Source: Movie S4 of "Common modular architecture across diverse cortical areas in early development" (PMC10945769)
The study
The authors use widefield and two-photon calcium imaging to record ongoing spontaneous activity in sensory areas (V1, A1, S1) and association areas (PPC, PFC) of young ferrets, and compare its spatial organization between areas.

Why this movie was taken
It is the example for primary somatosensory cortex (S1), one of five matching movies, one per area. Ferret kits were imaged through a cranial window at P21-24, 7 to 14 days before eye and ear canal opening, under light isoflurane anaesthesia in a quiet, dark room, with no stimulus described. Neurons express the calcium sensor GCaMP6s from a virus injected into layer 2/3 at P13-15. Single greyscale panel of widefield epifluorescence, shown as ΔF/F (brighter means calcium signal further above baseline); single cells are not resolved. The movie covers 10 s at real-time speed; acquisition was at 15 Hz, so frames are about 67 ms apart. No clock is printed. Scale bar 1 mm.

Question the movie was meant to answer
Does spontaneous activity occur in early S1, and what are its spatial pattern, extent and timing across the imaged cortex?

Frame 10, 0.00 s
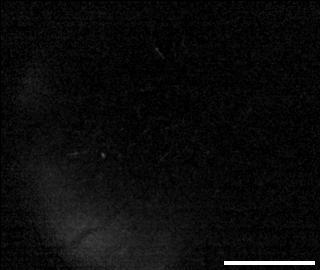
The system is layer 2/3 of a ferret kit's somatosensory cortex, a sheet of recurrently connected excitatory and inhibitory neurons receiving thalamic input while its long-range horizontal wiring is still immature. When these neurons fire, voltage-gated channels admit calcium, which GCaMP6s reports; the sensor rises within a few hundred milliseconds and decays more slowly, so each frame shows recent firing pooled over many cell bodies and neuropil, not individual spikes. In ferret visual cortex before eye opening, local excitation with lateral inhibition is thought to shape spontaneous activity into regularly spaced patches [PMC11109213], and GABA already restrains it by P21-23 [PMC8654369]. With no stimulus given, the recording asks whether S1 generates events of its own and whether they are organised similarly.

At this moment a spontaneous event is starting. For about half a second before, the whole roughly 3.5 mm-wide field sat near baseline; the first lift came one frame ago, and a population along one margin is now climbing in a diffuse band nearly 2 mm long, together with a fainter patch farther along the same margin. Both have already reached roughly 40-50% of a strong local signal in two frames, so this is neither the tail of an earlier event nor fixed uneven baseline. The dark line crossing the band is probably a surface vessel absorbing light; the tiny bright streaks elsewhere likely mark vessel edges shifting slightly, not neurons firing.

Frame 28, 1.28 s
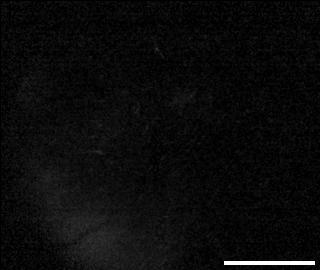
The marginal populations complete a brief, near-synchronous spontaneous burst. Calcium across the band and the separate patch farther along the margin climbs together, passing half its maximum within about 20 ms of 0.00 s in all of them, and peaks near 0.28 s. It then fades in place with a half-time of roughly 0.6 s, to about a third of the peak by 1.28 s, still well above the quiet level before the event. The fast rise suggests a synchronous burst. The slower fall probably reflects mostly calcium clearance and GCaMP6s unbinding after firing has dropped, with inhibition, synaptic depression or adaptation as likely terminators.

The active tissue is patchy: local peaks stand out within the band, and the distant patch brightens with weaker signal between. No wavefront is visible at this sampling, so shared thalamic drive or fast lateral coupling could explain the co-activation.

Two faint patches in the interior differ in timing. One accompanies the peak; another, about 0.6 mm away, appears near 0.64 s and lingers as the main event decays, suggesting a weak, later recruitment or a separate local event.

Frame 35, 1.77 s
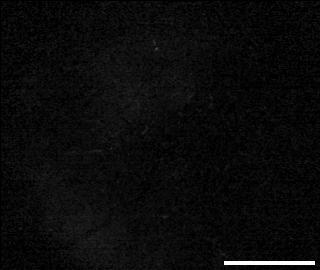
The neurons in the marginal band have probably largely stopped firing, and the remaining calcium signal drains away in place. The band fades steadily to roughly 20% of its peak by 1.77 s, and the separate patch farther along the margin follows it to a similar fraction. This continued fall shows that the glow left at 1.28 s was decaying signal rather than fixed uneven baseline. The slow tail, lasting over a second after the peak, fits GCaMP6s kinetics and calcium clearance, perhaps with some residual firing.

As the band decays, a different interior population becomes weakly active. A diffuse rise roughly 1 mm across begins near 1.4 s, levels off by about 1.63 s and persists at 1.77 s, nearly 2 mm from the band's brightest part. By then it is about as bright as what remains of the band. The small, lingering interior patch stops fading where it lies at the new group's edge. No front crosses the intervening cortex, so this is probably a separate weak local event or delayed recruitment, though out-of-focus signal or slow haemodynamic change could contribute at this low amplitude.

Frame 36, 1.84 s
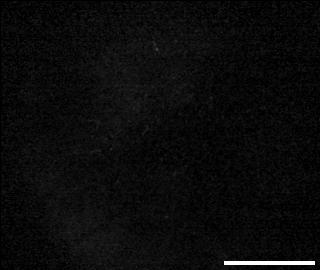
The interior population stays weakly active while the marginal band holds only the last of its calcium signal. Over this 67 ms step neither changes by clearly more than frame-to-frame noise. The interior rise, still roughly 1 mm across, has now persisted from about 1.63 s and is at most slightly stronger. That makes single-frame noise unlikely and favours sustained weak firing in a local layer 2/3 group, although a slow blood-volume change remains possible at this amplitude.

The interior signal is uneven and falls off more sharply on the side away from the band, hinting at a bounded domain. The band's residue is now comparably faint, so similar brightness here probably hides different states: slow GCaMP6s decay in the band and newer firing in the interior. Faint signal lies between them, but no front moves across it, so the frames do not show the band's activity spreading into the interior patch.

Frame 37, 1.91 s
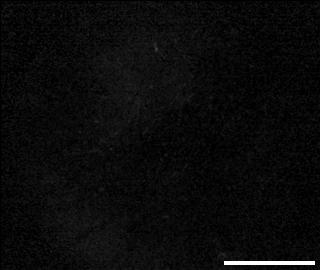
The cortex did not visibly change over this 67 ms step. The interior population keeps its weak, roughly 1 mm-wide calcium rise, the marginal band keeps its faint residue, and the tissue beyond the interior group's sharper edge stays near baseline. Any differences from 1.84 s are no larger than the flicker between neighbouring frames.

The lack of change still says something about the interior group. It has now been raised for nearly 0.3 s without the steep climb the band showed within about 0.2 s at the start. If the signal is neuronal, it probably comes from sparse or loosely timed firing that has not recruited the local recurrent network into a synchronous burst. A stronger event could still grow from it, or it could simply fade. The band's residue is also too weak to tell the end of GCaMP6s decay from a little continued firing.

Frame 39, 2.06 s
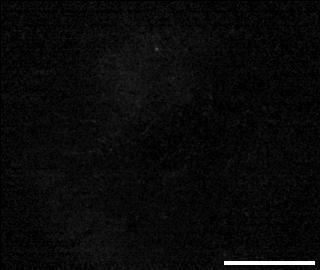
The two weakly active populations are diverging. The marginal band keeps losing its calcium residue and by 2.06 s stands about 30% lower than at 1.84 s, though still clearly above the quiet cortex, while the interior group holds its roughly 1 mm-wide rise at about the same level. The band's decline continues the smooth fall seen since the peak and fits calcium clearance and GCaMP6s unbinding with little new firing.

The interior group has now stayed raised for about 0.4 s. Its steadiness while the band dims argues against a field-wide baseline shift and suggests that some sparse firing is replacing the calcium being cleared. GCaMP6s decays slowly enough, however, that a weak, brief bout could also look nearly flat over this time, and a local blood-volume change is not excluded. The group shows no outward spread or steep climb, so it has not visibly recruited the surrounding cortex.

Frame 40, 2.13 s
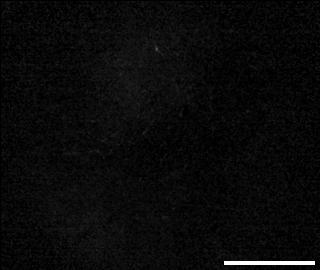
The cortex made no clear step over these 67 ms. The interior population keeps its weak calcium rise, now held for about 0.5 s. It remains roughly 1 mm across and uneven, strongest near its middle, with no steep climb or moving edge; it may be just past its maximum, since it has slipped by about a tenth since 1.99 s. Sparse, loosely timed firing that offsets calcium clearance remains the likeliest explanation, with slow GCaMP6s decay or a blood-volume change still possible.

The marginal band also keeps a broad, faint residue, weaker than the interior signal but still above the quiet cortex beyond the interior group's sharper edge. It does not change from 2.06 s, a pause within noise that leaves its slow decline intact. Its neurons are probably at the end of slow sensor decay, perhaps with a little firing. Cortex between the two groups stays lower, so they remain separate weak domains. The thin streaks there are probably shifting vessel edges, not recruited neurons.

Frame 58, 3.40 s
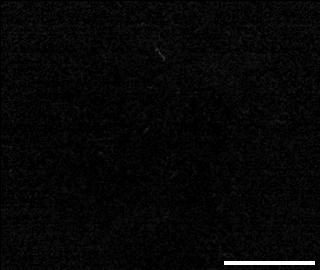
Both weakly active populations fall silent, and the S1 field returns to near baseline. The interior group's calcium rise, flat until 2.13 s, is already falling at 2.34 s, faint by 2.77 s and gone by about 3 s. It shrinks in place, with no edge moving into neighbouring cortex, so the weak firing never recruited a larger synchronous event. This smooth decline over roughly 0.8 s fits calcium clearance and GCaMP6s unbinding once firing stops.

The marginal band's residue fades over the same period. The parallel loss could mean that a shared drive to both groups ended, or simply that the same sensor kinetics apply to both; a haemodynamic dimming could add to it. The thin streaks outlast the calcium signal, supporting vessel edges as their source.

At 3.40 s, a faint diffuse rise appears beyond the interior group's sharper edge, in cortex that had stayed quiet. It may be the first firing of another local group, but one weak frame cannot establish that.

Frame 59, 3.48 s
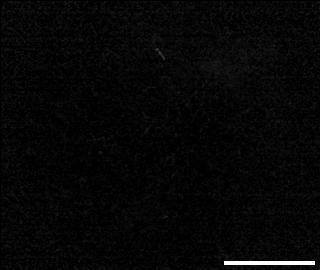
A new local group of layer 2/3 neurons is starting to fire in the cortex that brightened faintly at 3.40 s. Its calcium signal climbs clearly within one frame interval, with a core about 0.4-0.5 mm across inside a weaker, uneven halo roughly 1 mm wide. The rise recurs in the same place and strengthens, so the tentative signal at 3.40 s was probably the true onset. A step this fast fits near-synchronous firing reported by GCaMP6s and is too quick for a blood-volume change, unlike the slow interior rise earlier.

Core and halo were both faintly present at 3.40 s and brighten in place, with no moving front. Thalamic input to this patch or local recurrent excitation could ignite it, and scattered fluorescence may widen the halo. The rest of the field stays near baseline, so the event is still weak and local, and whether it will recruit other domains is not yet visible.

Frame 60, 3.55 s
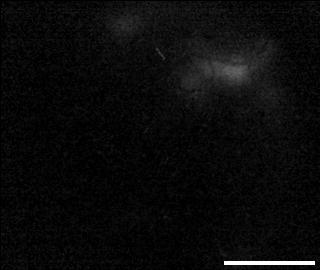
The layer 2/3 group that began firing at 3.40-3.48 s now ignites into a strong, largely synchronous burst. Its calcium signal jumps in one 67 ms step, far faster than its initial rise, as expected if recurrent excitation or a thalamic volley pushes many neurons to fire together. The core is elongated, about 0.5 mm long. The halo, now about 1.2 mm across, resolves into uneven lobes, including one roughly 0.45 mm from the brightest point, so scattered fluorescence alone no longer explains it.

A second population, about 0.4 mm wide and 1.3 mm from the core, also becomes active, with dimmer cortex between. No front is visible, but fast horizontal axons could cross that distance within one frame, so lateral recruitment and shared input both remain possible. The brightest point lies about 0.2 mm from its position at 3.48 s, perhaps through recruitment of neighbours, though that frame was noisy. Most of S1 stays near baseline, so the event is patchy and regional.

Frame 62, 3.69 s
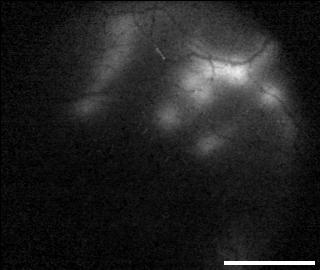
The burst grows into a multi-domain event, with new layer 2/3 groups recruited up to nearly 2 mm from the first core. The core and its neighbouring lobe keep brightening, and a patch about 0.5 mm to the core's other side is strong by 3.62 s. Two farther patches, only faint at 3.62 s, are distinct by 3.69 s. The second population becomes a band about 1 mm long, filling from its early-active end toward its far end. A weak rise also appears about 1.9 mm from the core.

This order suggests rapid, stepwise outward recruitment, although slower-rising groups driven by shared input could look similar. Each patch brightens in place, so no continuous front sweeps the cortex. Neighbouring peaks lie roughly 0.45-0.55 mm apart with dimmer tissue between, which fits local excitation limited by broader inhibition but does not show inhibition directly. The sharp dark lines are vessels absorbing light, not domain borders.

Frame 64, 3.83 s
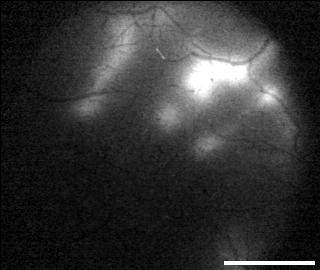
The burst now intensifies within the domains it has already recruited instead of invading new cortex. The core and its neighbouring lobe climb steeply by 3.76 s and form one intensely active zone about 0.7 mm long by 3.83 s. The lobe, dimmer at 3.69 s, catches up with the core, which fits later recruitment followed by strong recurrent firing. Display saturation now hides any dip between them, so their apparent fusion does not prove that the domains have merged.

The long band and the patch on the core's other side also strengthen. The two farther patches brighten less and nearly level off by 3.83 s, probably reflecting weaker drive or stronger local inhibition. All keep their positions, and much of the field stays quiet, so the event remains a bounded mosaic. The weak group 1.9 mm away becomes clearer. GCaMP6s lags spiking, so firing may already be slowing. The diffuse rise between patches may be neuropil activity or scattered light.

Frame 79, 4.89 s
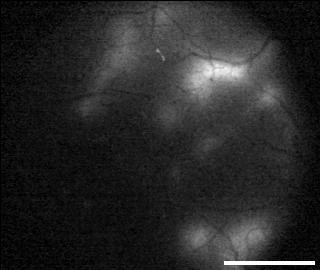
The first burst ends while a second ignites almost 2 mm away. The original domains hold near their maximum until about 4.04-4.18 s, then fade in place through 4.89 s. This fits firing that has largely stopped, followed by calcium clearance and GCaMP6s unbinding; inhibition, synaptic depression or adaptation could have ended it. The two farther patches fall only to about half their peak, in step with the band, with a half-time near 0.7 s. As saturation lifts, core and lobe remain joined by strong signal, with the core brighter, though how each decayed from its true peak is hidden.

The weakly active distant group keeps rising after the burst's domains turn down, then plateaus. Between 4.54 and 4.75 s it strengthens sharply, and a patch about 0.5 mm from its brightest part appears. Both persist at 4.89 s, with dimmer, vessel-crossed tissue between. A third, much weaker patch in the interior, about 0.8 mm from that partner, lights from about 4.8 s. No front links them to the first burst, and a delay of over 1 s is too long for direct axonal conduction. A separate local event is likely, though slow network recruitment or a later thalamic volley remains possible.

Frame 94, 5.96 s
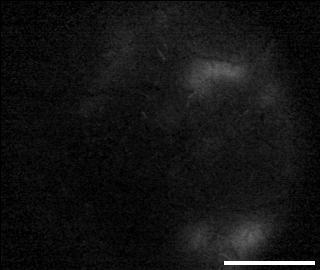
The second event proves brief, and both active regions now wind down without igniting new cortex. The two distant domains hold near their maximum until about 5.04 s, then fade in place. The one that had been weakly active earlier stays the brighter, while its later-appearing partner 0.6 mm away is faint by 5.96 s. That difference could reflect stronger or slightly longer firing in the first, since a weaker response also sinks into background sooner.

The original core and lobe keep losing calcium smoothly, falling well below half their displayed brightness over this second, yet their joined, elongated outline is preserved. The long band and smaller patches almost vanish. Decay without spread or renewed jumps fits calcium clearance and GCaMP6s unbinding after firing has mostly stopped, though sparse residual spikes cannot be excluded. The core, far brighter at 4.89 s, now roughly matches the stronger distant domain, consistent with the latter's later burst. Cortex that stayed out of both events remains near baseline.

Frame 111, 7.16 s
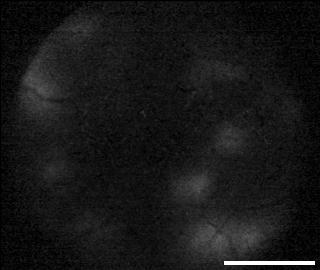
After a long decay, S1 starts a new, widely distributed event. Until about 7.0 s the strongly active domains only lose calcium, in place; the one exception is a compact interior patch about 0.3 mm wide, which lights weakly at 6.45-6.60 s where the weak interior group lay earlier, without recruiting its surroundings. By 7.16 s separate layer 2/3 groups are active up to nearly 3 mm apart: a band about 1 mm long along one margin, which includes the site of the opening event's separate patch, two interior patches about 0.6 mm apart, and the two domains of the second event, with fainter patches elsewhere.

Recruitment has a slight order. At 7.09 s the marginal band has risen furthest, the second event's pair follows, and the interior patches are barely lifted. A spread of a few tens of milliseconds over 2-3 mm, with quiet cortex between, is too fast for a slow wave and favours shared thalamic drive or fast long-range coupling. In visual cortex at a similar age, modules often join in sequence within an event, with only a minority of events fitting a linear wave [PMC12160389]. The patch spacing is again consistent with local excitation limited by broader inhibition.

The second event's weaker member now matches its partner, so relative participation varies between events. The first burst's core keeps fading, perhaps because it is still depressed or simply received little drive.

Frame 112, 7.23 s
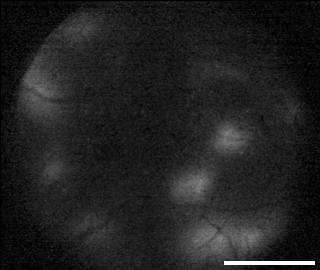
The widespread event ignites in a second, steeper step, as layer 2/3 groups that were weakly active at 7.16 s fire harder within 67 ms, almost all in place. The vessel-crossed pair and both interior patches climb most. The interior patch farther from that pair, clearly the dimmer one before, now nearly matches its neighbour, which suggests slightly later recruitment or a steeper local burst. The marginal band on the opposite side rises more modestly, so the groups share timing more closely than strength.

Two patches that were faint near the band's side of the cortex become distinct, and a weak one also strengthens at the opposite margin. All were already hinted at, so growth comes from groups joining in parallel, with no front crossing the quiet centre. This strengthens the case for a shared drive or fast long-range coupling, with local recurrent excitation amplifying each patch. The interior patches are about 0.3-0.4 mm wide at half height, with dim tissue between them, while the first burst's core does not re-ignite.

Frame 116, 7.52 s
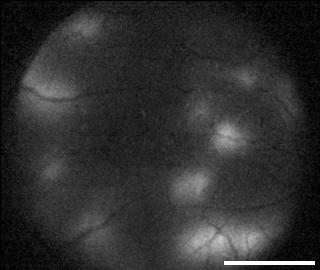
After a pause of about 0.2 s, S1 fires a second, near-synchronous round within the same event. From 7.23 to 7.45 s the active groups creep up only slightly. Then, in one 67 ms step, calcium jumps in the vessel-crossed pair and in the interior patch farther from it, while the other interior patch barely changes. GCaMP6s would smooth a single burst, so a plateau followed by a jump suggests a renewed volley that domains do not answer equally; thalamic input, recurrent re-excitation or both could supply it.

The same step recruits two further domains, about 0.35 and 0.6 mm from the brighter interior patch and 0.6 mm from each other, extending the patchy spacing. One lies over one end of the first burst's core, so part of that cortex fires again about 4 s after its first onset while the rest of the core stays at the level of quiet tissue. The marginal band also gains a new active zone 0.2-0.3 mm inward, and its far end brightens too. Local lateral recruitment may add to shared drive, but simultaneous distant jumps argue against a single travelling front. The slight rise across quieter cortex could be weak neuropil firing or scattered light.

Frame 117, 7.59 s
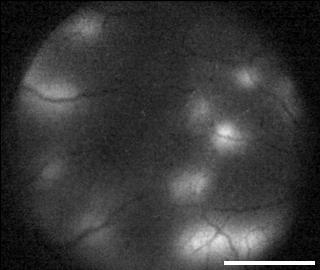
The second round of firing is still building, mainly in the layer 2/3 groups that answered it at 7.52 s. Calcium climbs further in the vessel-crossed pair, in the brighter interior patch and in both newly recruited domains. The new domain over the end of the first burst's core gains most clearly and becomes a compact peak, while the other interior patch only begins to lift. GCaMP6s takes more than one frame to reach its peak, so this continued rise could reflect the same volley still registering, extra recurrent firing, or both.

Participation therefore stays uneven. The marginal band's inward zone keeps pace with the pair and the interior patch, nearly 2 mm away, while the band's original outer part and the weaker groups farther along that side barely change. The brighter patch now peaks on one side of a fine vessel, perhaps where local firing is densest. Every domain brightens in place and the centre remains quiet, so this step amplifies the existing mosaic without spreading it.

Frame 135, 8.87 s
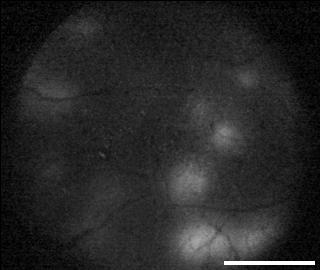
The second round of firing now recruits its laggard, then the whole event winds down. The interior patch nearer the vessel-crossed pair, which had only begun to lift at 7.59 s, climbs most steeply at about 7.80 s, some 0.2 s after its interior neighbour, and fills out to roughly 0.3-0.4 mm across at half height. It peaks near 7.9 s. It joined the round late, probably through lateral excitation from active neighbours or continuing thalamic drive. The delay of about three frames shows that recruitment within an event can be staggered, although no front appears.

The pair also strengthens to display saturation, while the marginal band on the opposite side peaks near 7.73 s and is already fading by 8.01 s. From about 7.94-8.01 s all domains dim in place, as expected when firing falls and calcium clears. At 8.87 s the laggard is still about a tenth brighter than its interior neighbour, the same lead it held at 8.01 s, and the two decay with similar half-times of about 0.65 s; its delay has not left it firing visibly longer. A faint diffuse rise across quieter cortex waxes and wanes with the event, perhaps neuropil activity or scattered light.

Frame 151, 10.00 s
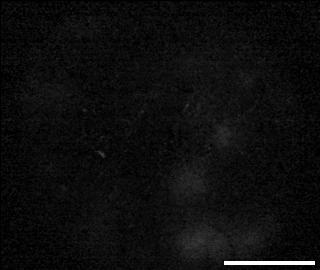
The third event dies away, and S1 returns almost to quiet without starting another. Every active layer 2/3 group loses calcium in place, with its outline kept and no renewed jump. The weaker domains and the marginal band sink almost to background by about 9.8 s, while the vessel-crossed pair and the two interior patches remain faintly visible at 10.00 s. The domains fall with similar half-times of about 0.6-0.7 s, which fits calcium clearance and GCaMP6s unbinding after firing has largely stopped. The pair probably outlasts the rest because it started from a higher peak. The late-joining interior patch keeps the same slight lead over its neighbour throughout, so the two decay alike and neither shows extra firing.

The diffuse signal across quieter cortex also falls away, tying it to the event, though haemodynamic dimming could contribute. Over these 10 s, unstimulated S1 produced discrete events built from separated patches, with different but partly overlapping combinations active each time, from regional to nearly field-wide. Their trigger, thalamic or cortical, remains unresolved.

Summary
Layer 2/3 neurons in developing S1 form a recurrent network. When many fire together, GCaMP6s reports their calcium as local patches that rise quickly and fade with a half-time of about 0.6-0.7 s. Local excitation probably amplifies each patch, while inhibition, adaptation or synaptic depression probably limits it.

From a quiet field, a marginal band and separate patch fired together at 0.00 s, peaked near 0.28 s and then decayed. A weak interior population followed from about 1.4 to 3 s. A strong regional burst began at 3.40-3.48 s, recruited domains up to nearly 2 mm from its core by 3.69 s, and peaked near 3.9-4.18 s. A distant pair of domains fired strongly from 4.54-4.75 s and faded after 5.04 s. A small interior patch flickered weakly at 6.45-6.60 s. From about 7.0-7.16 s a widespread event engaged groups nearly 3 mm apart, the marginal band slightly ahead of the rest. It gained a second round at 7.52 s, peaked near 7.9 s and was almost gone at 10.00 s. Domains mostly brightened and faded in place, separated by dimmer cortex.

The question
The movie clearly shows spontaneous activity in early S1, with no stimulus described. Its pattern is modular: patches about 0.2-0.4 mm wide at half height, often with neighbours 0.35-0.65 mm apart, plus longer bands (3.69 and 7.16 s). Extent ranges from a single weak patch (6.5 s) or local pair (4.75-5.04 s) to groups across most of the field (7.16-8.01 s). Events ignite within a few frames, last one to three seconds including sensor decay, and recur irregularly. Some sites are reused, but with different partners: the opening event's separate patch lies within the last event's marginal band.

The answer is partial for typical event rate, regularity of spacing and comparison between areas, because this is one 10 s example under anaesthesia; averaged over its frames, the patches show no repeating spacing clear enough to call a wavelength. Nor does it identify the trigger. In ferret visual cortex before eye opening, modular patterns persist without thalamic input but need intracortical excitation [PMC11109213]; whether this holds in S1 is not tested here.

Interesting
1. The distant pair fired again by 7.16 s, about 2 s after its plateau ended. Of the first burst's core, only one end re-fired, at 7.52 s, while the rest stayed at the level of quiet cortex. Recovery may depend on burst strength, or inputs may differ. I am confident of the difference, not the cause. Longer recordings could test participation against interval and previous amplitude; patterned optogenetic stimulation could probe recovery.

2. The last event came in rounds: a plateau from 7.23 to 7.45 s, an uneven jump at 7.52 s, and one interior patch joining about 0.2 s later than its neighbour. This could mean repeated thalamic volleys or cortical re-excitation. The stagger is fairly certain. Simultaneous thalamic recording, or thalamic silencing, could separate these.

3. The interior population stayed weakly raised from 1.63 to 2.13 s without igniting. It may reflect sparse firing that failed to recruit its neighbours, but a blood-volume change is possible, so confidence is low. A compact patch inside the same territory lit weakly at 6.45-6.60 s, again without spreading. Two-photon imaging of cells with haemodynamic correction would test this.

